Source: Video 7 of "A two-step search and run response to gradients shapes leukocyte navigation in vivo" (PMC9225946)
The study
The authors make small two-photon laser wounds in live, anaesthetised zebrafish larvae about 3 days old, film neutrophils before and after wounding, and test what different actin structures contribute to their behaviour.

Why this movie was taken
It is part of the dose testing of two inhibitors. Larvae are Tg(mpx:Lifeact-Ruby): neutrophils carry Lifeact-Ruby, a label for actin filaments, shown here in white on black. Two sequences, each for one drug: (A) CK666, 100 µM, which inhibits Arp2/3 (branched actin networks), and (B) Blebbistatin, 200 µM, which inhibits Myosin-II (contractility). The opening title card says the cells are filmed pre- and post-laser wound. In the matching experiments, larvae were first given LTB4 to bring neutrophils into the ventral fin, which was then wounded; the caption does not repeat this. No untreated control is mentioned. Two-photon imaging, probably projections; one frame every 20 s, played at 15 frames per second; printed clock, probably min:s. Scale bar 30 µm.

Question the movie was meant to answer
How do neutrophils look and behave before and after a laser wound at a high dose of each inhibitor?

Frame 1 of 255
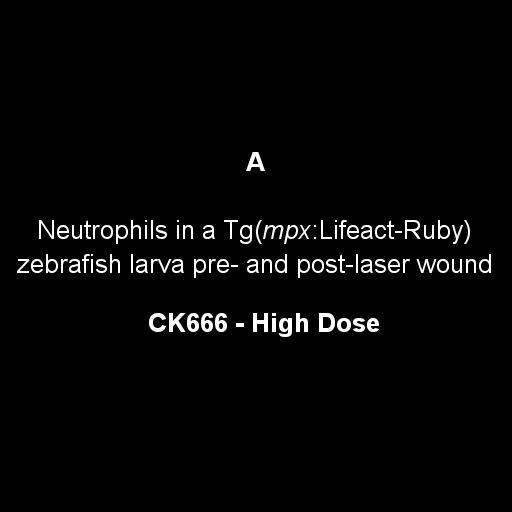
The system is the neutrophil inside living tissue: a fast amoeboid cell that crawls through the larval fin and gathers at damage. A migrating neutrophil normally divides its actin between two ends. At the front, Arp2/3 seeds new filaments off the sides of existing ones, and the resulting branched network pushes the membrane out as broad, splitting pseudopods. At the back and along the cortex, Myosin-II pulls on actin filaments, squeezing the cell body forward and retracting the tail. Chemoattractants such as LTB4, and signals released by damaged cells, bias where these machines act, so the cell polarises and turns toward a wound.

The experiment removes one machine at a time. CK666 at 100 µM, named on this opening card, holds Arp2/3 inactive; blebbistatin will later block Myosin-II. Because the drug probably reaches all tissues of the larva, some effects could be indirect. Lifeact-Ruby, driven by the mpx promoter, reports where filaments collect in neutrophils, though it does not distinguish branched from unbranched actin.

No cell is visible yet, so the neutrophils' state cannot be judged. If Arp2/3 is needed here, I would expect fewer broad protrusions and poorer steering, perhaps with thin spikes or blebs instead.

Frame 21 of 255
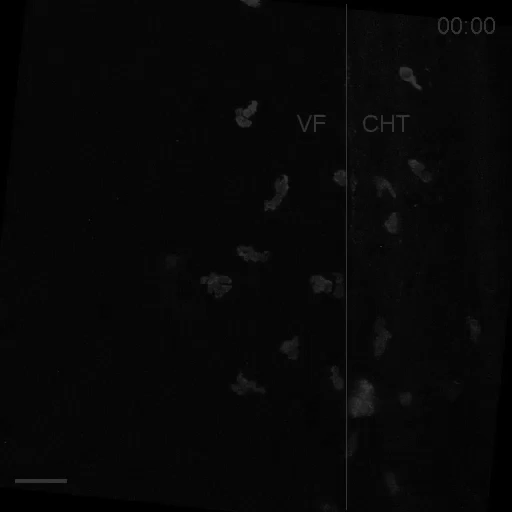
Neutrophils already occupy two compartments at 00:00: the caudal hematopoietic tissue (CHT), where larval neutrophils are produced and stored, and the ventral fin (VF), where roughly ten cells lie scattered, several close to the CHT border. Fin tissue normally holds few neutrophils, so these cells were probably drawn out by LTB4, as in the matching experiments. If so, they had enough motility to leave the CHT, but the frame cannot say whether they did so before CK666 took effect. No wound or cluster around one is evident, which fits a pre-wound start.

The cells have not simply rounded up. Several fin neutrophils are elongated or bluntly lobed, and one CHT cell has a rounded body with a narrow extension. Lifeact-Ruby marks filaments across the cell bodies with some brighter patches, so a substantial actin cytoskeleton remains, perhaps cortical and formin-built. A single time point cannot show whether these lobes are active protrusions or stalled shapes.

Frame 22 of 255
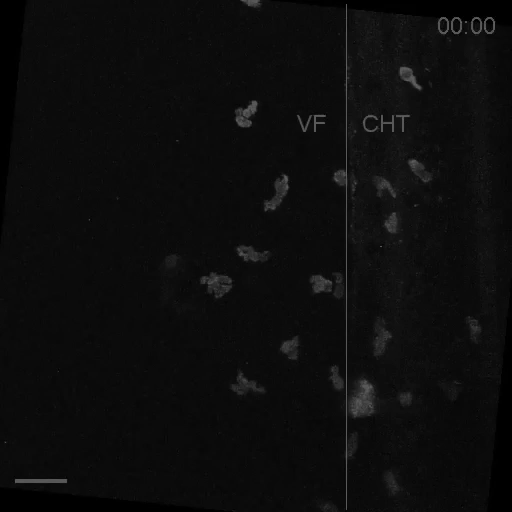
The neutrophils have not changed: the clock still reads 00:00 and each cell keeps its place and outline. The stronger Lifeact-Ruby signal is the video fading in, not new actin assembly.

The cell edges are now easier to read. Several fin neutrophils have knobbly contours, and the uppermost one is divided into rounded lobes by dark clefts, with no obvious broad, thin sheet at any cell's front. That would fit weakened branched-actin protrusion under CK666, with rounded lobes perhaps pushed out by cortical contraction. However, untreated neutrophils in tissue can also look lobed, and two touching cells could give the same clefts. Whether these lobes extend, retract or carry the cells forward needs later time points.

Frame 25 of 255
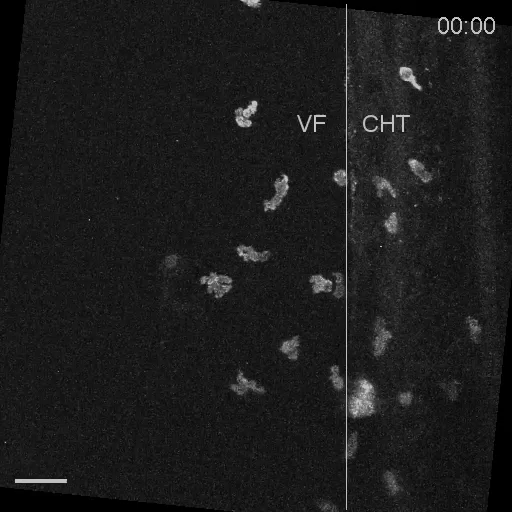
The neutrophils are still at the same instant, 00:00. No cell has moved or changed shape, and the continuing fade-in accounts for the brighter Lifeact-Ruby, so this interval says nothing yet about motility under CK666.

In the brighter image, actin placement is easier to judge. The CHT neutrophil with the narrow extension carries filaments as a rim around a darker centre, suggesting a cortical shell over the nucleus and cytoplasm, and its extension is labelled too. In the uppermost fin neutrophil the rounded lobes are themselves actin-rich. In other cells, a newly detached bleb starts with little actin and rebuilds its cortex within tens of seconds, so these lobes, if they are blebs, are probably not brand new. Most fin neutrophils show no single strongly actin-rich pole, which could mean weak front–rear polarity, but a static, probably projected view cannot establish that.

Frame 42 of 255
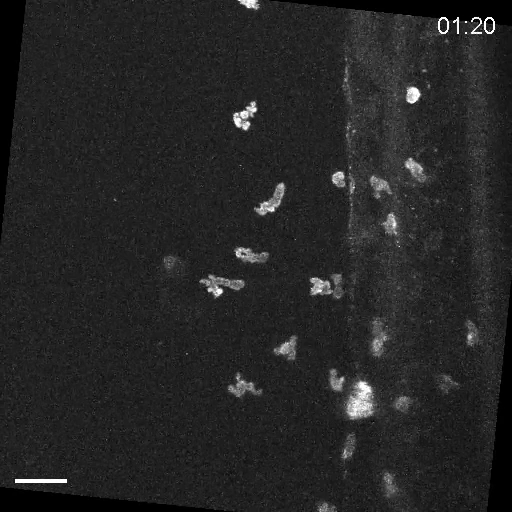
With Arp2/3 presumably inhibited, the fin neutrophils can still remodel their shape quickly but gain little ground: over 80 s most keep their positions. The clearest change is in the compact, many-lobed fin cell, which between 00:20 and 01:20 drives out a blunt, finger-like process toward the CHT. The finger ends up roughly 12 µm long and its tip gains about 8 µm, while the lobed body shrinks. Cytoplasm was therefore probably driven into one narrow outlet, by Myosin-II pressure, formin-built filaments or residual branching; Lifeact cannot tell these apart. The uppermost cell only rearranges its actin-rich knobs in place, so those lobes are dynamic but unproductive.

Motility is not abolished. The curved fin neutrophil advances its lower end and withdraws its upper one, shifting about 5 µm. The CHT cell shortens its extension, rounds up and ends about 10 µm away on the extension's side, as if the body had moved into a leading process. No wound response is evident, so this is still probably pre-wound behaviour.

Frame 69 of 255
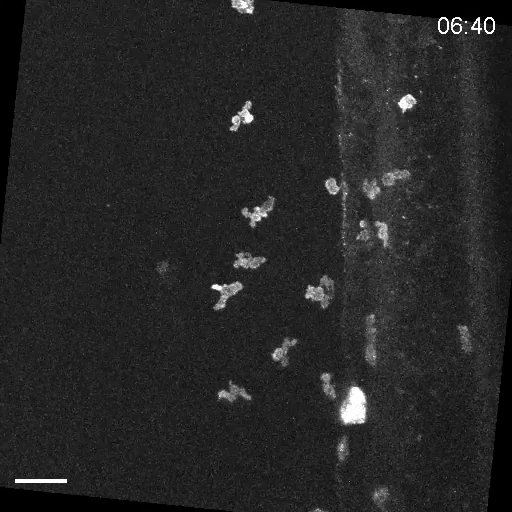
The fin neutrophils keep remodelling their actin but hardly travel: after allowing for about 6 µm of drift of the whole larva, most stay within a cell length of where they were over 320 s. The authors' label at 05:00, "Cells slow down", agrees. These cells are displaced by only about 1 µm in a minute, whereas in the study's larva given LTB4 without inhibitor (Video 1) moving fin neutrophils typically cover 6–11 µm. Force generation persists, so the deficit looks more like failure to build one lasting front, as expected if Arp2/3 is blocked.

The cell that sent out the finger shows this best. By 05:00 it adds a second arm, making a Y, while its opposite end thins; by 06:40 that end has shortened to an actin-bright stub, probably pulled in by Myosin-II. Its rear gains about 10 µm, its front only a few. The curved neutrophil likewise withdraws its upper end but splits its lower end into short knobs.

Some CHT neutrophils also elongate or shift several micrometres, so motility is not abolished there either. No wound response is visible.

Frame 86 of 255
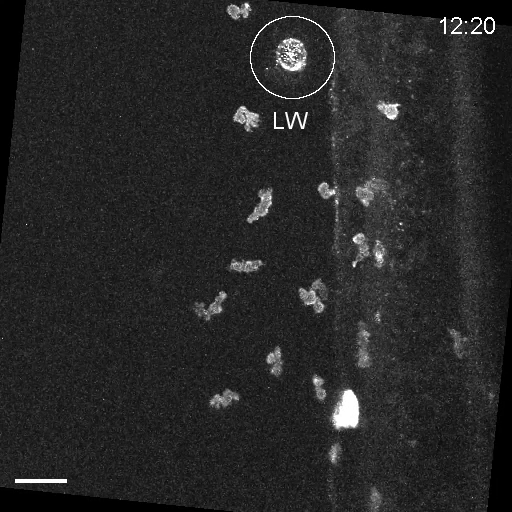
The fin tissue has now been injured: the laser wound (LW) is first visible at 12:00, having been absent at 11:40, in the ventral fin near the CHT border. A faint arc gives way by 12:20 to a speckled disc about 18 µm across, probably autofluorescent damaged tissue rather than Lifeact-Ruby in a neutrophil. The nearest neutrophils lie about 40 µm from its centre, and none has reached it, but less than a minute has passed, too little to judge recruitment. The bright, rounded CHT neutrophil, about 65 µm away, puts out a short process from its wound-facing side by 12:00 and a second, thin one by 12:20. That could be an early response to damage signals or a coincidence.

Before the wound, neutrophils under CK666 switched direction rather than holding one front. The Y-shaped cell lengthened away from the CHT, while its CHT-side end became actin-bright by about 10:20 and then withdrew, probably by Myosin-II contraction; net shift was only about 7 µm. The curved neutrophil absorbed its lower knobs and moved about 9 µm toward its upper end, a reversal that began before wounding. The uppermost fin neutrophil splayed short processes, started to draw them in before the wound and is more compact after it. Contractile and protrusive activity therefore persist, but polarity remains short-lived.

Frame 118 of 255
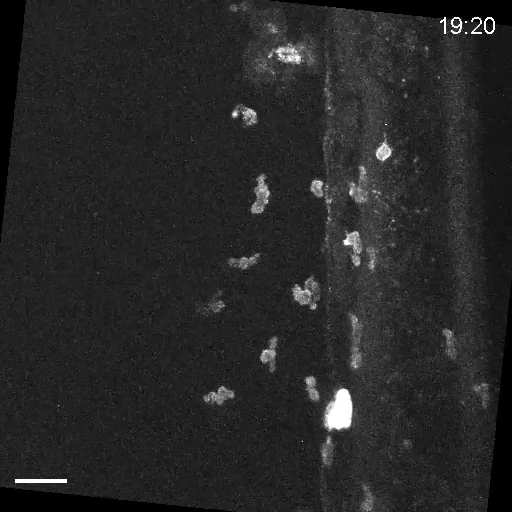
The fin neutrophils mount no collective response to the wound in its first seven minutes. The nearest fully visible one stays just over 40 µm from the wound centre, rounding off its remaining points and then folding into a compact hook without closing in, and no cluster forms. In the study's larva without inhibitor (Video 1), cells starting about 50 µm from a similar wound's centre touch its rim in under two minutes, so recruitment here is clearly defective. The curved cell below creeps about 6 µm woundward with a short knobbly front, but this continues a reversal begun before wounding. The Y-shaped cell and one at the field's edge grow dim, probably leaving focus. Shape change without sustained directed travel fits Arp2/3 loss.

One CHT neutrophil does travel: it withdraws its short wound-facing processes, rounds up by 15:40, then shifts about 12 µm away from the wound within two minutes and slows, trailing a thin process. This could be a retraction fibre behind a contractile cell, or a tether as flow drags it along a vessel. A neighbouring CHT cell extends a narrow process woundward.

The damaged core shrinks to a narrow patch within diffuse haze, probably as injured tissue collapses; a dim neutrophil hidden there cannot be excluded.

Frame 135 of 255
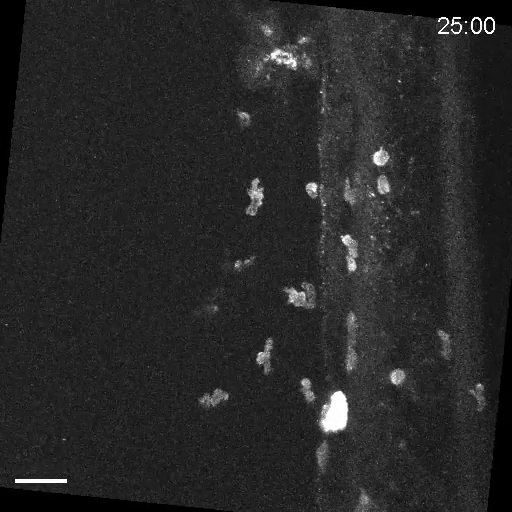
About 13 minutes after wounding, fin neutrophils still have not gathered at the wound, by which time many cells pack the wound in the study's uninhibited larva (Video 1). After correcting for drift, the nearest one stays put while its hooked body reduces to a small, dim knob. Contraction may contribute, but other outer fin cells also fade, so some loss of focus is likely. The curved cell stops its woundward creep, and the many-lobed cell by the CHT border reshapes short knobs without moving off. Remodelling therefore still fails to become travel, as expected with little Arp2/3 activity.

The mobile cells are rounded ones on the CHT side. One appears abruptly by 23:40, barely moves for 40 s, then jumps about 19 µm within a single 20 s interval, so it was probably carried by flow in a vessel rather than crawling. Another lies against the previously mobile cell by 22:00, then has separated from it by 24:40; both are full-sized, favouring an encounter over division. The first cell has largely stopped and its tether has shortened.

The wound becomes more granular, but no tracked neutrophil has entered it.

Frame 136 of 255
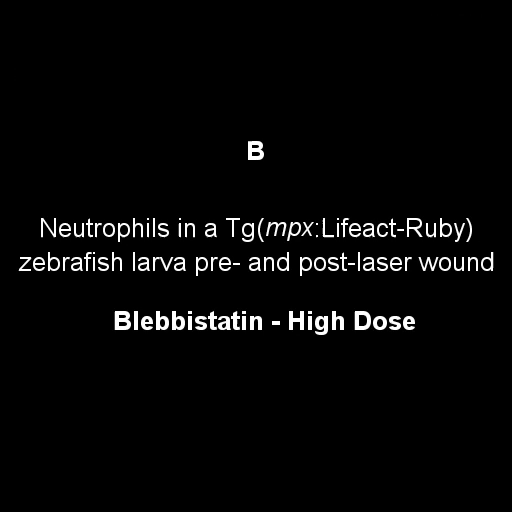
The experiment now removes the opposite machine. The CK666 sequence ended at 25:00 with fin neutrophils still reshaping but not gathered at the wound, and the card names high-dose blebbistatin in the same reporter line, probably in another larva. Blebbistatin holds Myosin-II in a state that binds actin weakly, so filaments can still assemble, and Arp2/3 can still branch them, but cortex and tail are pulled less.

No neutrophil is visible yet, so there is no response to judge. If contractility is needed here, I would expect protrusions at the front to persist while tails stretch and detach late, perhaps with several competing fronts. This also tests an earlier guess: if Myosin-II pressure made the rounded lobes under CK666, such lobes should become rarer, although the two drugs leave different actin networks. Blebbistatin also inhibits muscle myosins, including cardiac, so weaker blood flow could alter neutrophil supply indirectly.

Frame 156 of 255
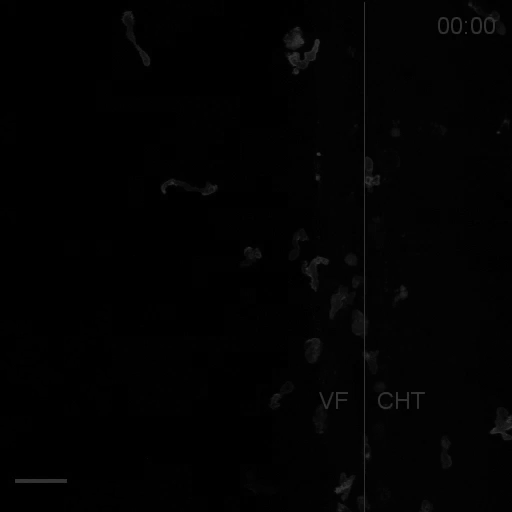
Under high-dose blebbistatin, many neutrophils are already out in the ventral fin at 00:00, crowded near the CHT border with a few farther out. No wound is evident, so LTB4 probably drew them there, possibly before Myosin-II was blocked.

The two outermost elongated cells look most like cells short of contractility. Each spans roughly 30 µm, with swollen or curved actin-rich ends joined by a thinner waist. Protrusion could have carried one end forward while a weakly contracting rear failed to follow, or both ends could be competing fronts. Untreated neutrophils can also stretch while squeezing through tissue, so one instant cannot decide.

The effect is not uniform: cells by the border include rounded and branched forms, and one fin neutrophil is a compact cluster of small lobes. Lobes therefore persist in at least one cell, which mildly weakens my guess that Myosin-II pressure makes them, unless inhibition is incomplete. Lifeact-Ruby still marks rims and ends, so filaments remain; motility awaits later times.

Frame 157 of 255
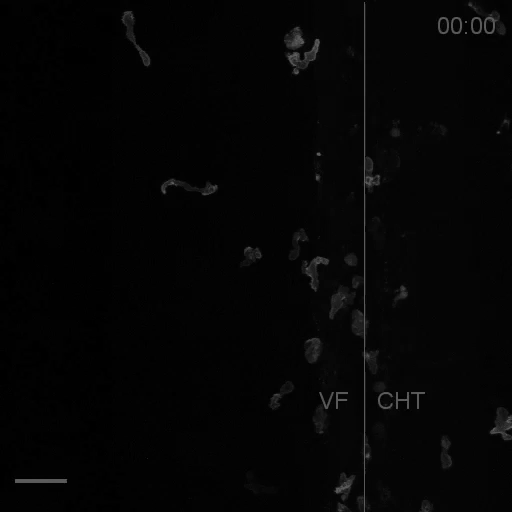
The neutrophils have not changed: the clock still reads 00:00, every cell keeps its place and outline, and the rise in Lifeact-Ruby is the video fading in. Nothing can yet be said about speed under blebbistatin.

The clearer signal does refine where filaments sit. The outer elongated fin cell with a hooked end concentrates actin at both ends and only faintly along its waist, which suits either two competing fronts or a front plus an unretracted tail. Near the CHT border, one fin neutrophil has a broad, ragged end opposite a tapered one, and its T-shaped neighbour has finely knobbly edges. These could be Arp2/3-built protrusions persisting without strong contraction, but their direction of travel is unknown. A rounded neighbour carries actin ridges across its body, so blocking Myosin-II has evidently not stripped filaments from the cells.

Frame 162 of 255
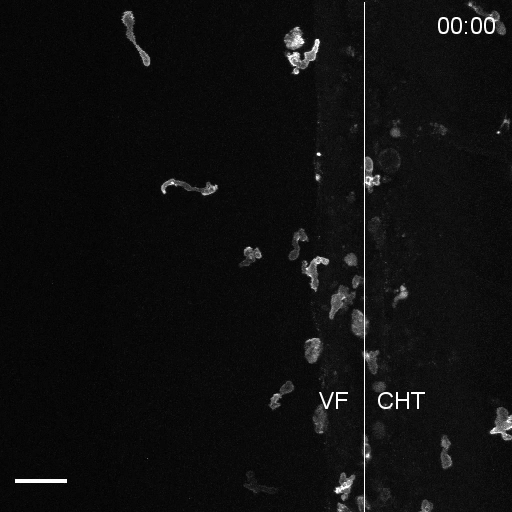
The neutrophils are still at the same 00:00 instant: none has moved or changed shape, and the completed fade-in explains the stronger Lifeact-Ruby, so motility under blebbistatin remains untested.

At full brightness, filaments line the thin waists of both outer elongated fin cells as well as their ends. This softens my reading that the hooked cell's waist is actin-poor, because a thin process holds less label and looks faint anyway. A continuous cortex along the waist suits a stretched, unretracted rear as well as competing fronts. The other outer cell is more informative: its end farther from the CHT is broad and finely serrated, while the opposite end is smooth and bulb-like. That asymmetry suggests a protrusive front and a trailing rear, so polarity may survive with weakened Myosin-II, but only movement can confirm which end leads.

In the CHT, a faint ring about 12 µm across is probably a rounded cell with cortical actin.

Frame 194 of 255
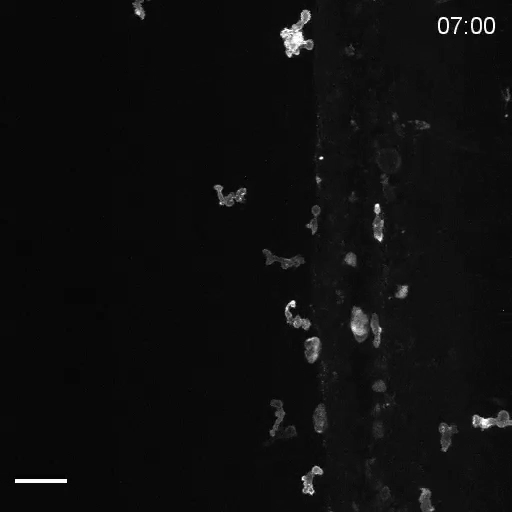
Under blebbistatin the neutrophils do travel, so blocking Myosin-II has not cost them front–rear polarity. While the stationary oval cells show almost no drift, several fin neutrophils cover about 17–29 µm in seven minutes, well beyond most fin cells under CK666. That pace, roughly 2.5–4 µm/min, is still slow: moving fin cells in the study's larva without inhibitor (Video 1) typically cover 6–11 µm in a minute.

The outermost cell confirms that its broad, serrated end leads: the end flares into a T by 01:40, and the bulb-like rear follows as the cell leaves the field. The hooked cell straightens, branches at its CHT-facing front, then draws its long rear in by about 30 µm. My reading of an unretracted rear was therefore too strong; rears retract, perhaps through residual Myosin-II or forward pull from the front. Another neutrophil enters along the fin from about 03:00 behind a ragged front and joins the uppermost group by about 06:00.

Fronts remain restless. The T-shaped cell forks, curls and ends as beads joined by thin necks, suggesting Arp2/3-driven branching with weak cortical cohesion. Such lobes further weaken my Myosin-II pressure guess. No wound is evident.

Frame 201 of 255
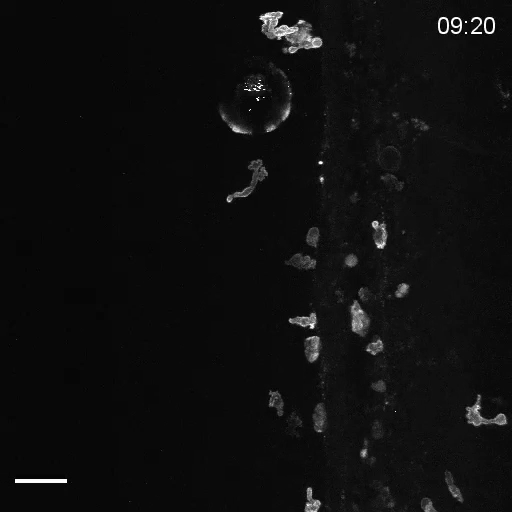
The fin tissue under blebbistatin is now wounded: between 09:00 and 09:20 a ring about 40 µm across with a speckled centre appears. It is probably a laser-made gas bubble rimmed by autofluorescent damaged tissue, not actin. One frame is too soon to judge recruitment.

The formerly hooked neutrophil, now about 15 µm from the rim along the body axis, was already heading there: from 07:00 its knobbly front advanced about 19 µm while its rear moved only about half as far, leaving a roughly 30 µm body with a thin tail and actin-bright tip. Its approach therefore precedes the wound and cannot be a response. Protrusion outpacing tail retraction is expected when Myosin-II is weak, although two border cells do shorten their rears, so the lag is not universal.

The uppermost group, on the wound's other side, likewise sends lobes outward before wounding, probably as the neutrophil that joined it pushes past. A border neutrophil compacts and shifts 3–4 µm away within the wounding interval, but it was already moving that way, so neither steering nor tissue displacement by the wound is needed to explain it.

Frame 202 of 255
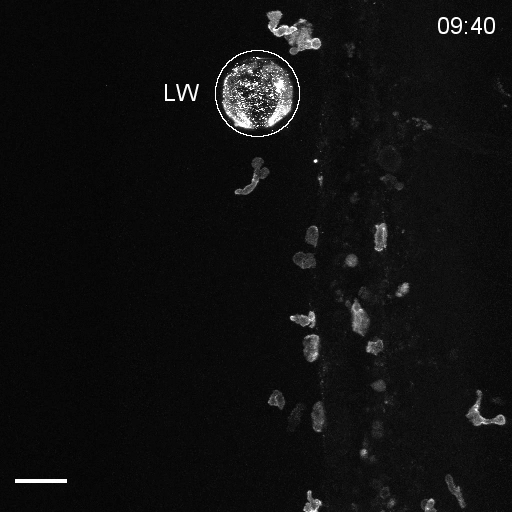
Neutrophils change shape almost at once after wounding, before any travel to the wound. Within 20 s, the formerly hooked cell replaces its finely knobbly front with two smooth, rounded lobes that carry less Lifeact-Ruby than its rear, while its tail tip shortens about 5 µm. Its front gains no clear ground, so it contracts toward the wound-facing end rather than advancing.

Several other cells also lose ragged edges: one at the CHT border draws in its pointed end and rounds up, and a more distant fin cell becomes smoother. Such a widespread change suggests a fast signal from damaged cells, such as ATP, or a mechanical or osmotic shock that collapses branched-actin ruffles; some loss of fine detail could come from the image itself. Neutrophils in the study's uninhibited larva (Video 1) keep jagged outlines at the same stage, so weak contractility may make the cortex easier to disturb. The dim, smooth lobes resemble blebs, which would imply residual pressure despite blebbistatin.

The labelled wound fills with bright speckle, probably bubble or debris signal, not neutrophil actin.

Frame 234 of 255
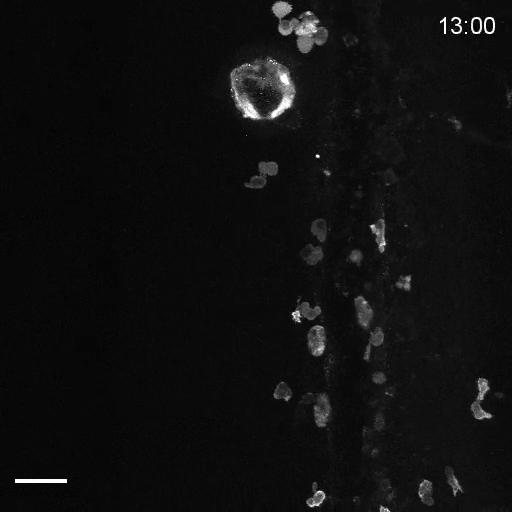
Under blebbistatin, neutrophils near the wound stall as clusters of smooth lobes instead of travelling to it. The formerly hooked cell contracts from both ends: after allowing for a few micrometres of tissue drift, its front draws back about 6 µm, mostly by 10:40, its rear shortens too, and the gap to the wound rim widens from about 15 to over 20 µm. The uppermost group, closest of all at 8–9 µm from the rim, swaps ragged processes for several smooth balls by 11:20 and keeps them at 13:00 without advancing, so the loss of ruffles lasts minutes. The authors label this "Cells slow down".

Lifeact-Ruby looks diffuse in many lobes, suggesting weak cortical actin. At the CHT border, dim lobes adjoin a small actin-bright, ragged piece, perhaps one cell's contracted end or a second cell. Residual pressure could make such blebs, but osmotic swelling or injury is also possible, including light damage, since blebbistatin is phototoxic under blue light [PMC4886532].

More distant neutrophils keep angular, actin-rich edges and still reshape, favouring a partly local effect. The wound's speckle clears to leave a bright rim, with no neutrophil recognisable there.

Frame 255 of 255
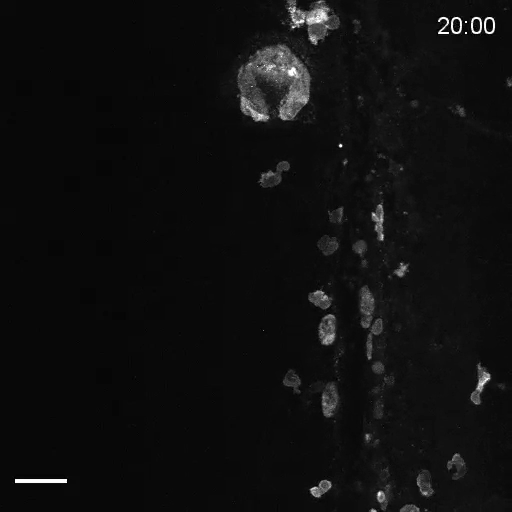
Neutrophils near the wound are recovering their actin but not their directed travel. By 20:00, nearly 11 minutes after wounding, the formerly hooked cell is still over 20 µm from the rim and the uppermost group still 8–9 µm away. In the hooked cell, the wound-facing lobe grows a few fine spikes around 16:20, then shrinks to a small ball while the far lobe swells, so cytoplasm probably passed through the neck between them. Lifeact-Ruby brightens in the far lobe, first on its side away from the wound at 18:00–18:20, then from about 19:00 as a ragged edge on its ventral flank, roughly across the wound direction. Renewed protrusion therefore wanders rather than locking onto the wound. The uppermost group also regrows ragged, actin-rich processes beside remaining smooth balls.

This recovery argues against lethal injury in these cells and suggests a temporary disturbance of the cortex. At the CHT border, the bright piece and dim lobes merge into one compact body, favouring one cell over two.

The wound's rim thickens inward and its outline widens slightly, probably as the bubble and damaged tissue rearrange. No neutrophil is recognisable there. Under both drugs, then, shape change continues without recruitment, whereas in the study's uninhibited larva (Video 1) cells reach the rim in under two minutes.

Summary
Crawling neutrophils usually combine a branched-actin front built by Arp2/3 with Myosin-II contraction at the cortex and rear. Both sequences start with neutrophils already in the ventral fin, probably drawn by LTB4.

Under CK666, fin neutrophils extend fingers, split and reverse ends, but are displaced by only about 1 µm in a minute before wounding. The wound appears between 11:40 and 12:00. Shape change continues to 25:00, yet no recognisable neutrophil enters the wound. The fastest displacements are in rounded cells on the CHT side, one of which jumps about 19 µm in 20 s and is probably carried by flow.

Under blebbistatin, several fin neutrophils travel 17–29 µm in seven minutes, with branching fronts, thin necks and rears that do retract. After wounding at 09:00–09:20, several lose ragged edges within 20 s. Cells near the wound become smooth, dim lobes to 13:00; one draws back from the rim and the closest group stays 8–9 µm away. By 18:00–20:00 some regain actin-rich edges, but still do not gather. Actin remodelling thus persists under either drug without effective recruitment.

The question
Largely answered for appearance and movement. With high-dose CK666, neutrophils are lobed or finger-like, active but short-lived in polarity, and nearly stationary before wounding (frames 42, 69); they do not cluster afterwards (86–135). With high-dose blebbistatin, they are long, branched or beaded and travel at about 2.5–4 µm/min before wounding (156–194), then become smooth-lobed, stall and partly recover without reaching the wound (201–255).

This movie has no uninhibited larva, but the study's Video 1 supplies one: moving fin neutrophils there typically cover 6–11 µm in a minute, and cells touch a similar wound's rim in under two minutes and pack it within about ten. Against that, both high doses slow the cells and abolish visible recruitment. In the study's Video 8, neutrophils at lower doses (40–50 µM CK666, 150 µM blebbistatin) still formed wound-facing fronts within about three to five minutes, so the complete stall here probably reflects dose.

The cause is less clear: each drug is shown in one sequence, wound sizes differ, some outer CK666 cells leave focus, and post-wound filming is short. The movie cannot separate lost motility from lost wound sensing, or direct from whole-larva effects.

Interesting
1. *Rapid smoothing after wounding under blebbistatin.* A wound signal or osmotic shock may transiently dismantle ruffles. The nearest CK666 cell also rounds off, but began before its wound; cells in Video 1 stay jagged. Some distant blebbistatin cells smooth too, so distance dependence is uncertain. I am confident of the change, not its cause. Test: wound larvae at several doses, image calcium and membrane, change bath osmolarity, and use a photostable blebbistatin.

2. *Rounded lobes under both drugs.* Neither full Arp2/3 nor full Myosin-II activity may be needed to make them; weak cortex or cortex–membrane attachment could suffice. In T cells, partial Arp3 loss lowers cortical tension and causes blebbing [PMC7028084]. Moderate confidence, as inhibition may be incomplete. Test: label membrane with actin, verify inhibition using myosin reporters, and combine the drugs.

3. *Actin recovery without aim.* In the formerly hooked blebbistatin cell, rebuilt actin appears first away from the wound, then along the ventral flank, never settling on the wound-facing side. Polarity may restart before it is coupled to the wound gradient. Low confidence: one cell, two minutes. Test: track PI3K or Rac reporters across many cells at matched distances, with controls and longer filming.

